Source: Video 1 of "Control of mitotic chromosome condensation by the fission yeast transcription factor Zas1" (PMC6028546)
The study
The authors use a live-cell microscopy assay in the fission yeast Schizosaccharomyces pombe to screen temperature-sensitive mutants for factors that affect chromosome condensation in mitosis, then study one gene found this way.

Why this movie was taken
It illustrates the assay. Two positions on the longest chromosome arm carry lac and tet operator repeats, bound by GFP-LacI (green focus) and TetR-tdTomato (red focus). Elsewhere the paper uses the green channel to show nuclear morphology. The strain is probably the otherwise wild-type assay strain, but the caption does not say. One field of many cells is shown, both channels merged; coloured track lines are drawn on at least one cell late in the movie. The methods give 10 z-planes 0.4 µm apart every 45 s, and 25°C for this video. Printed clock 0 to about 51 min 40 s (h:min:s). Scale bar 10 µm.

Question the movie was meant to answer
How do the positions of the two labelled loci, and the distance between them, change over time as a cell passes through mitosis?

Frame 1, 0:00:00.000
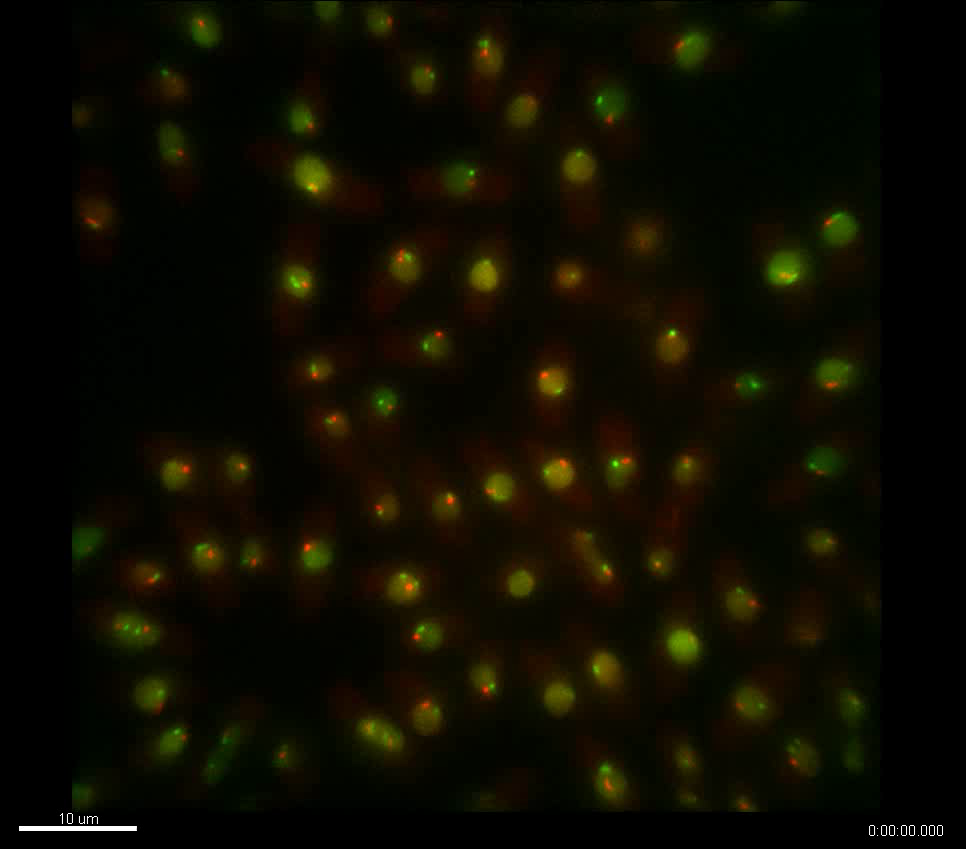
These are fission yeast cells, each carrying two tagged sites on the longest chromosome arm: a lac array bound by GFP-LacI and a tet array bound by TetR-tdTomato. The distance between the foci reports how compactly the intervening chromatin is folded. In S. pombe, condensin and other factors shorten the arms at mitotic entry. The spindle then pulls sister chromatids apart inside an intact nuclear envelope, and the arms decondense again after division. The assay asks when the two loci draw together and how they move as sisters segregate.

The population is asynchronous and mostly in interphase, probably largely G2, the longest phase in fast-growing cells. Most cells hold one rounded nucleus, filled with diffuse fluorescence that is probably unbound reporter. In many nuclei the two foci are clearly apart, often near the nuclear edge, as expected of uncondensed chromatin; in others they nearly touch, so spacing varies from cell to cell, partly because of chromatin motion and viewing angle. Some arrays look elongated or doubled, which could be replicated sisters slightly separated or a stretched array. A few cells have elongated nuclei, one holding several foci in a row, so they are probably already dividing. A single time point cannot yet show condensation.

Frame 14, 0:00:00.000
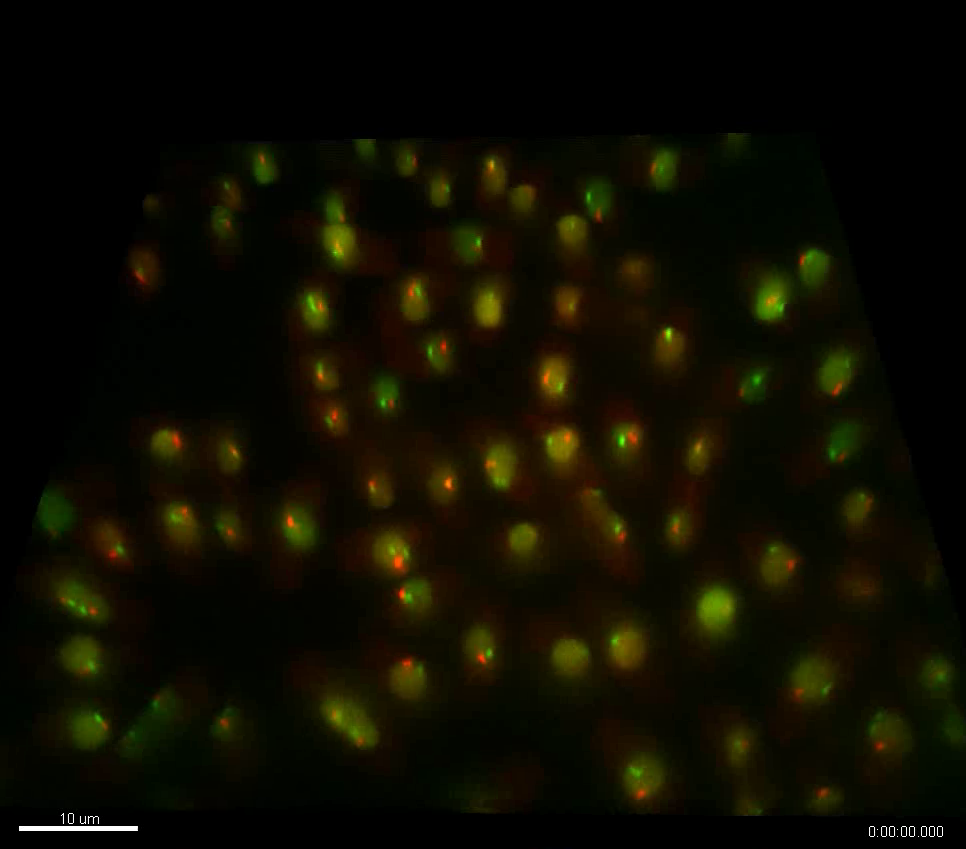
No biological time passes here. The clock stays at zero while the rendered volume is tilted, so no chromatin has moved, condensed or segregated, and the changes in spacing between foci come from the viewing angle.

The tilt does show that each nucleus is a volume in which the two loci can lie at different depths. Some pairs that nearly touched face-on now look further apart, and others appear closer, so the distance that reports chromatin folding has to be measured in three dimensions. Stretching of nuclei and foci along the depth axis is probably mostly the coarse axial resolution, not extended chromatin.

The long nucleus near the middle of the population stays long when tilted, with a faint GFP-LacI focus at one end and a lac–tet pair at the other. This strengthens the earlier suggestion that it is dividing, probably in anaphase with sister loci already pulled apart; a single time point cannot prove it.

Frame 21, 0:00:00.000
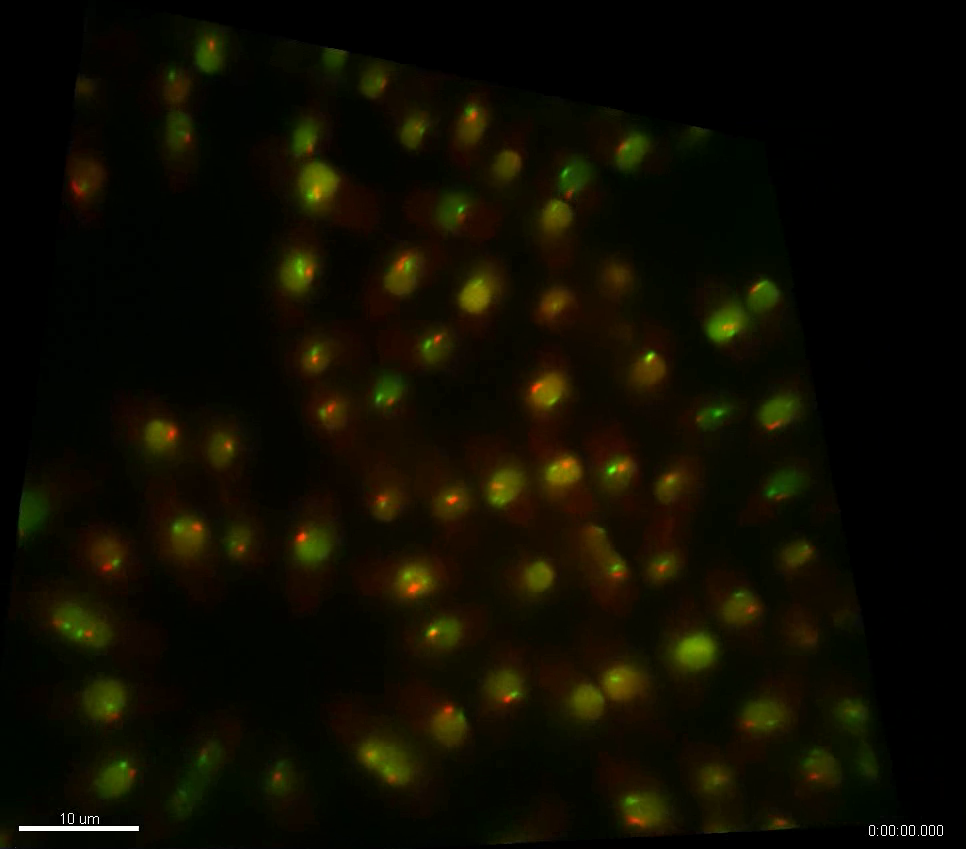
The chromatin is still at its starting state. The clock remains at zero while the volume turns, so loci that close up or separate here have not condensed or segregated. Two neighbouring rounded nuclei also come to nearly touch, purely through perspective. Foci across the population now lengthen in much the same direction, which fits optical blur along depth and weakens the earlier idea that elongated foci are stretched arrays or split sisters.

Shapes that survive the rotation are more likely real. The long central nucleus keeps its GFP-LacI focus at one end and its lac–tet pair at the other, still consistent with anaphase, although no matching tet focus is clear at the first end. Two other nuclei toward the edge of the field also stay elongated, one with several foci in a row, so they too are probably dividing. Only later time points can show whether they separate.

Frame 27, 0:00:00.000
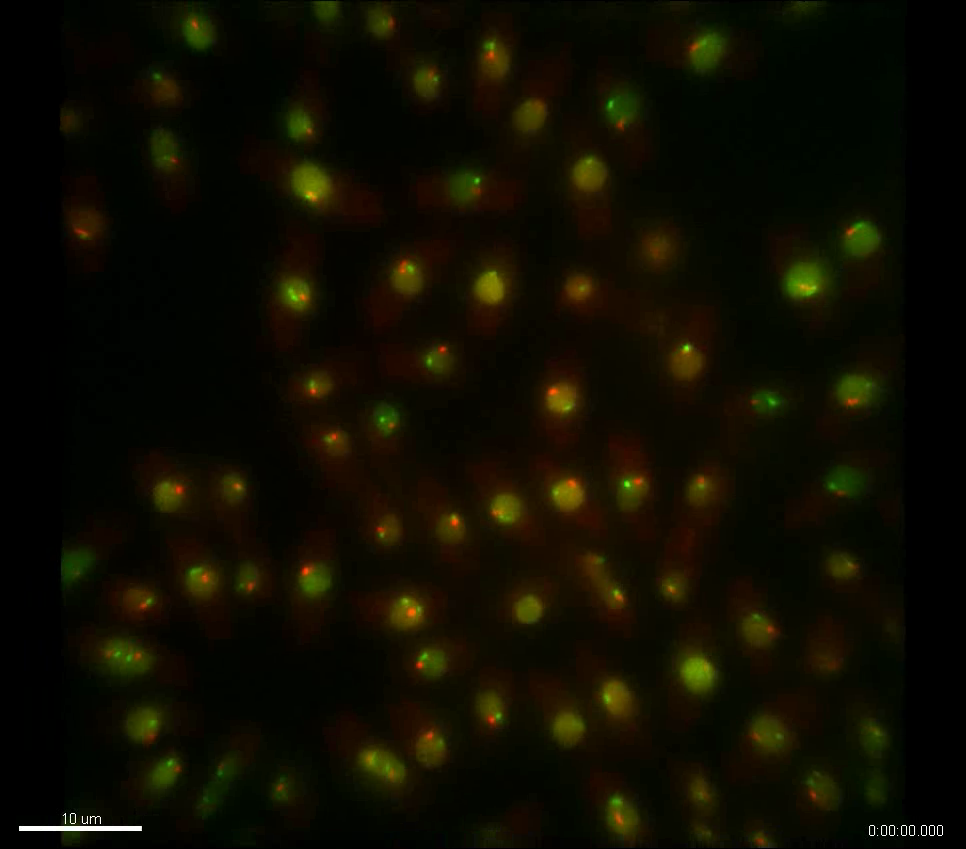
The chromatin is still at its starting state: the clock stays at zero as the volume turns back toward face-on, so no locus has moved. Many foci that looked drawn out during the tilt are compact again, which confirms that most of their stretching was optical blur along depth. The two nuclei that nearly touched are clearly apart once more, each in its own cell, so they were not sister nuclei.

The elongated nuclei persist face-on. The central one is about 4 µm long, against roughly 3 µm for the rounded interphase nuclei, with foci toward both ends. That fits anaphase inside the closed nuclear envelope, when a lengthening spindle would stretch the nucleus. Just beside it, two smaller nuclei about 8 µm apart share a band of faint cytoplasmic signal, and each carries foci. They may be daughters of a recent division before cell separation, though two cells end to end would look similar.

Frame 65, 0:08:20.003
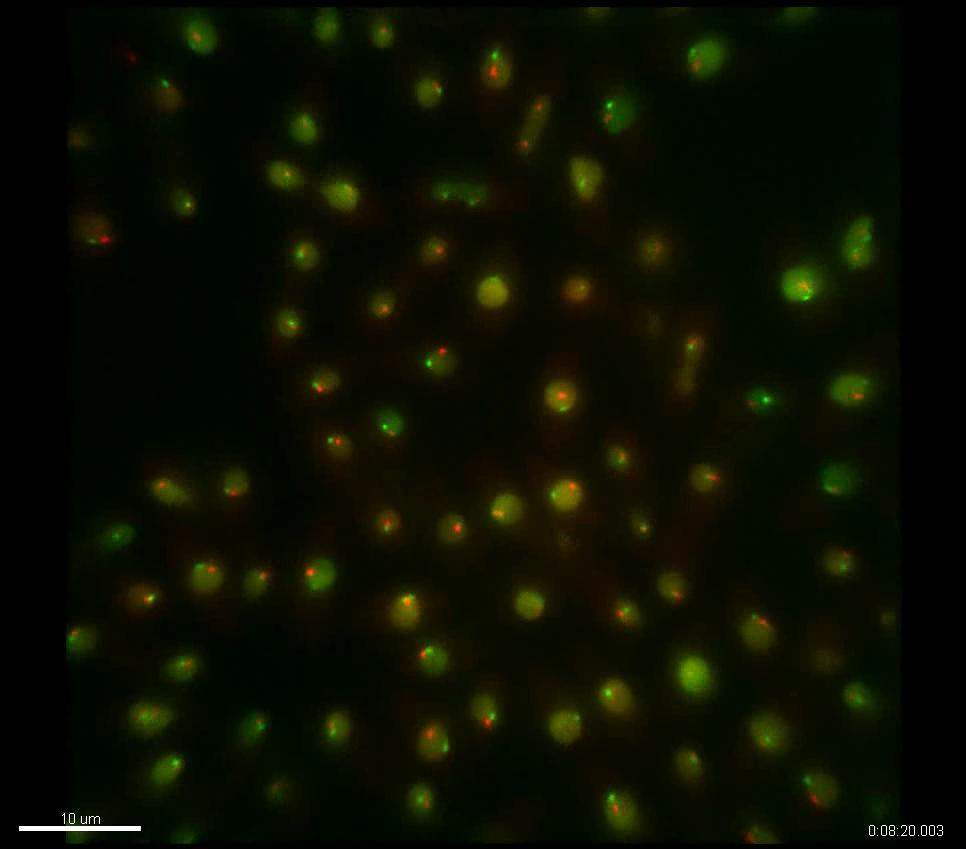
A wave of mitosis runs through the field as anaphase spindles probably pull sister chromatids apart inside closed nuclei. The long central nucleus thins into a dumbbell by about 3 min and then resolves into two daughters, one very faint, confirming it was in anaphase; the nucleus with foci in a row also divides, its daughters ending about 8-9 µm apart.

Other nuclei go from round to rod to two small daughters in roughly 5-6 min. Diffuse reporter stays nuclear as they stretch, as expected of closed mitosis. In rods, foci lie toward both ends, and many daughters carry a closely spaced lac–tet pair, fitting arms that segregate compactly, though the condensation step itself is not resolved here.

At least eight nuclei divide and a few more are elongated now, too many for the mostly G2, asynchronous population I proposed; the cells were probably partly synchronised. Most other nuclei stay round, their foci only jiggling.

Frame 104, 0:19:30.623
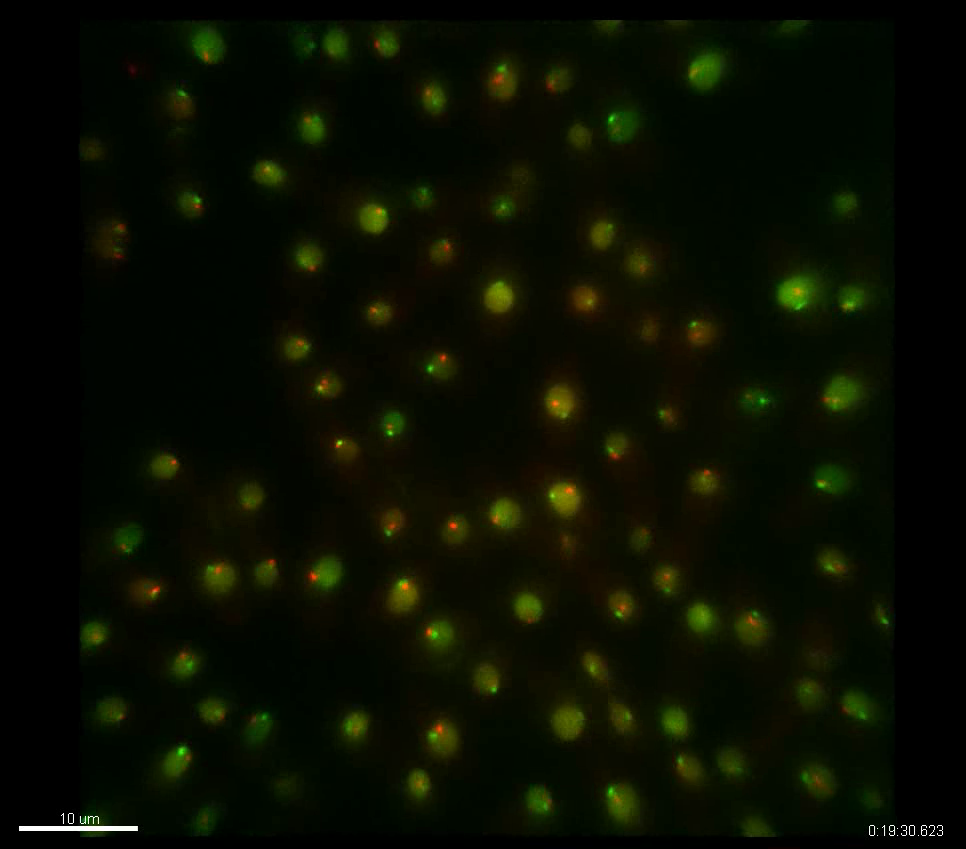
The mitotic wave carries on and then thins out. About nine more nuclei divide over these 11 minutes, but few are clearly elongated now, which fits partly synchronised cells.

One bright nucleus shows the sequence well. It is oval at 10 min, a rod at 12 min and two daughters by 14 min. The daughters are then roughly 5 µm apart, widening to about 7 µm by 16 min and 9 µm now. This slowing separation suggests anaphase B ending, as sliding spindle microtubules, not visible here, finish pushing the poles apart. Its neighbour follows about five minutes later, becoming a thin rod at 17.5 min and small daughters now.

At the edge of the field, a formerly round nucleus has lengthened, with lac and tet signal toward both ends, so its sisters have probably just begun separating. Each end holds its two loci close together, consistent with compact arms, but the preceding approach of lac to tet is still not resolved.

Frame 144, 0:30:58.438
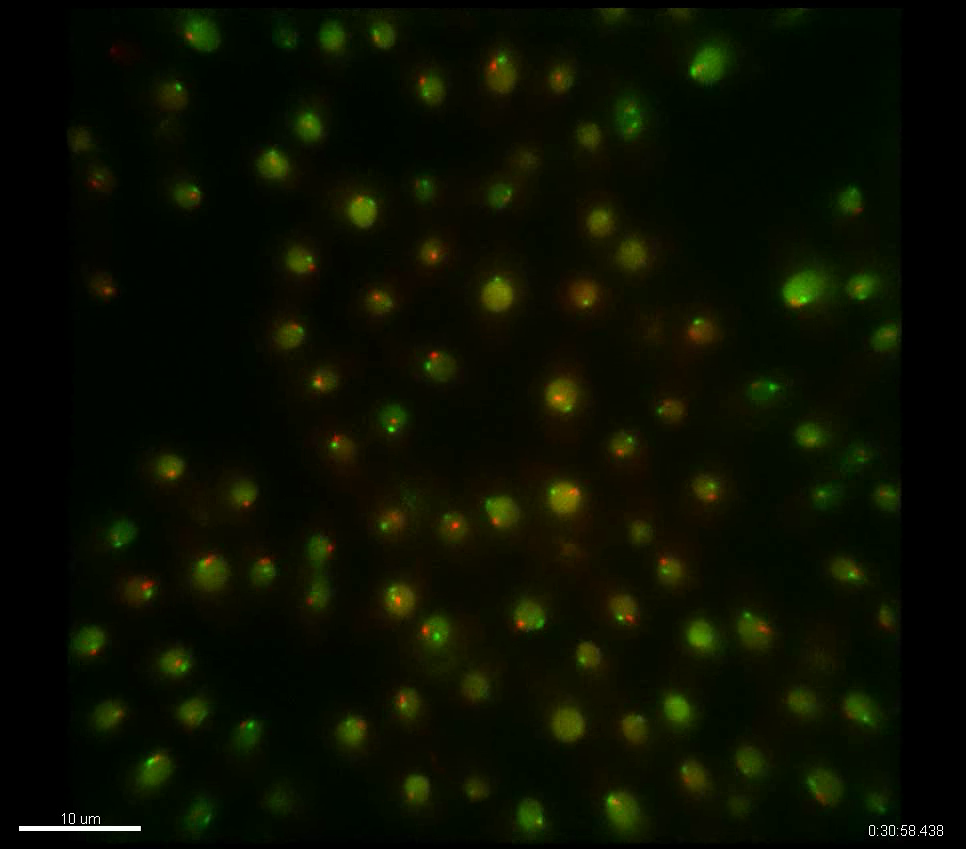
The remaining mitotic cells pass through anaphase, but the wave is fading: about four nuclei finish splitting in this interval, against about nine in the last.

The lengthened nucleus at the field edge has divided, confirming that its sisters were separating. A large neighbouring nucleus stays round until 19.5 min. It broadens at 21.5 min, with tet signal apparently at two sites, then becomes a rod at 23 min and two daughters by 25 min, now about 10 µm apart. Chromatids therefore probably part before the spindle visibly stretches the envelope.

Two later cells catch intermediate stages. One has daughters only about 4 µm apart, each with lac and tet foci close together. The other is a dumbbell, its lobes still joined by a nuclear bridge and a tet focus in each, as expected of closed mitosis. A third nucleus, now oval with several foci, is probably entering anaphase. Round nuclei meanwhile keep variable lac–tet spacing, so compact pairs in anaphase fit condensed arms, though these views are not 3D measurements.

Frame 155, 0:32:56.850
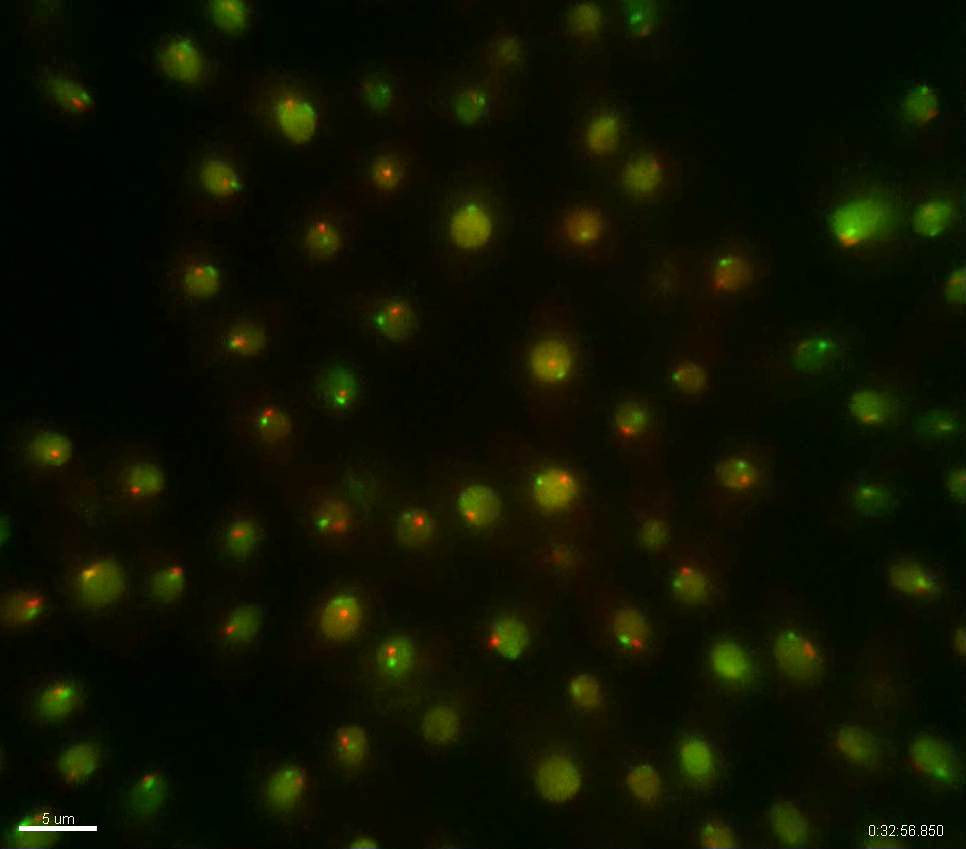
Two nuclei caught mid-anaphase pull their sisters further apart. The dumbbell nucleus loses its bridge by about 31.5 min and resolves into two small rounded daughters, their centres moving from about 4 to nearly 6 µm apart in two minutes. The close pair near the opposite edge widens from about 4 to 6 µm. This roughly 1 µm/min pace fits anaphase B spindle elongation, although the spindle is unlabelled. Both daughters of the dumbbell keep diffuse reporter, as expected if the envelope pinches and reseals around each chromatin mass.

Each of these daughters also shows tet and lac foci close together, consistent with arms still compact during segregation. The oval nucleus with several foci seems to lengthen, with foci toward both ends, supporting anaphase entry.

Most other nuclei stay round, with only local chromatin motion. The clock then holds at 32:56.850 while the view is enlarged, so the larger nuclei and wider spacings are not growth or decondensation.

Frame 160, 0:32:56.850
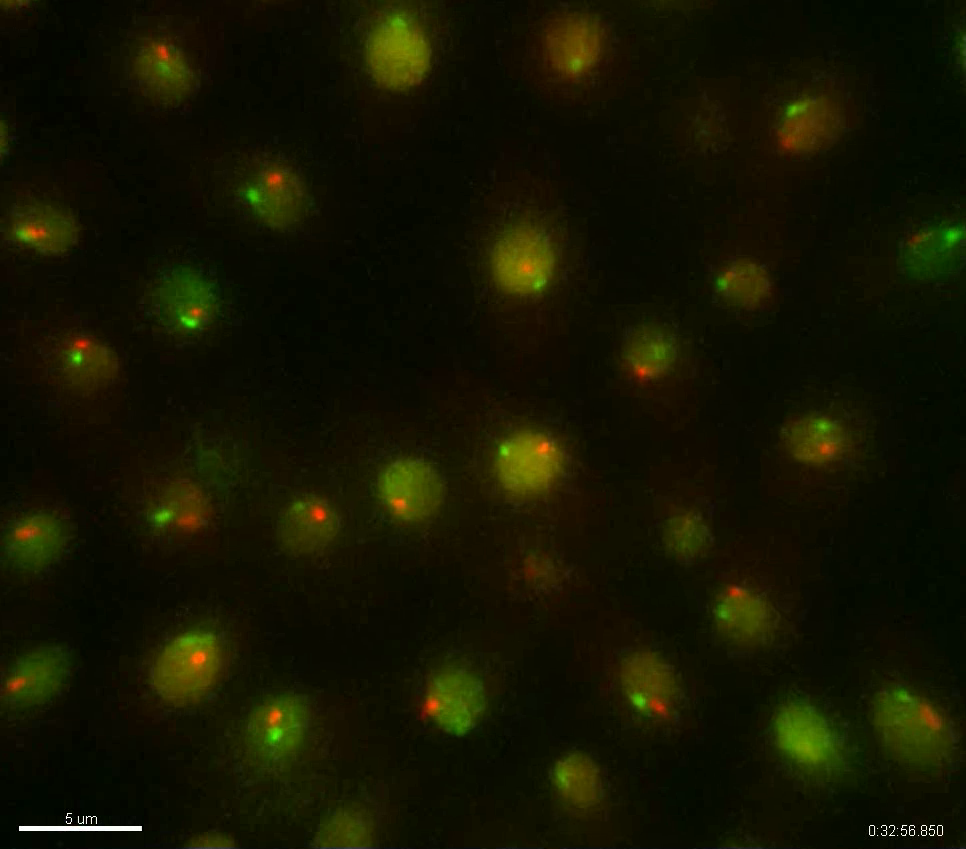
The chromatin is paused rather than changing: the clock stays at 32:56.850 while the view is enlarged, so no locus has moved, condensed or segregated.

The closer view shows how differently the same chromosome region is arranged in neighbouring rounded, probably interphase nuclei. In one bright nucleus about 2.7 µm wide, near the middle of the population, the lac and tet foci sit near the envelope roughly 1.6 µm apart. In others the foci are about 0.7-1 µm apart or nearly touch. These are projected distances, so some close pairs may be separated in depth, but flexible uncondensed chromatin would also give such a spread. A single short distance therefore cannot identify a condensed arm; the assay needs the same nucleus followed through mitosis, and the widely spaced pair is a useful starting point.

Several nuclei are only about 2 µm wide, probably daughters of recent divisions that have not yet regrown.

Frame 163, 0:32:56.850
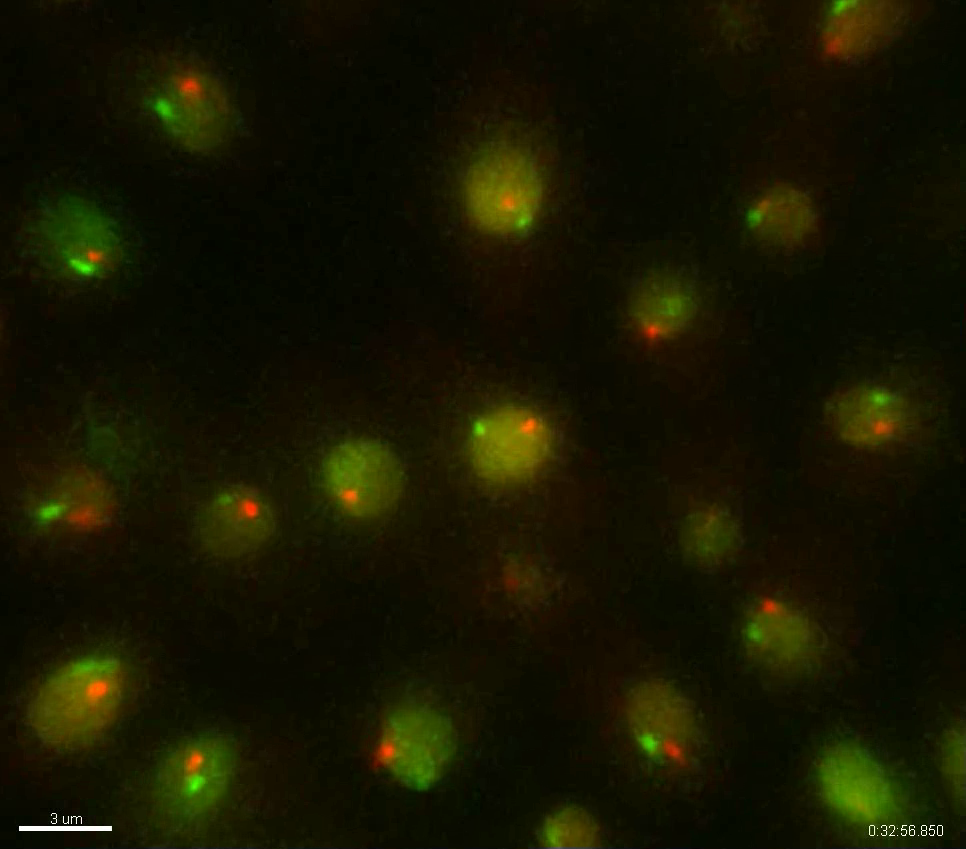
The chromatin remains paused at 32:56.850. The view is only enlarged further, so the growing gaps between loci on screen are not decondensation: in the central bright nucleus, lac and tet stay about 1.6-1.7 µm apart against the scale bar.

The closer view shows that the arrays themselves differ in form. In one large oval nucleus, the GFP-LacI signal spreads into an arc roughly 1.5 µm long along the nuclear edge, while its tet focus stays compact. Another nucleus has a short lac bar beside a small tet focus. Because these shapes lie in the plane of the face-on view, depth blur alone does not explain them, so my earlier dismissal of stretched arrays or split sisters was too broad. Replicated sister arrays lying side by side, locally open chromatin, or movement during acquisition are all possible. For the assay, such spread signals make the locus position, and so the lac–tet distance, less certain in interphase than for compact foci.

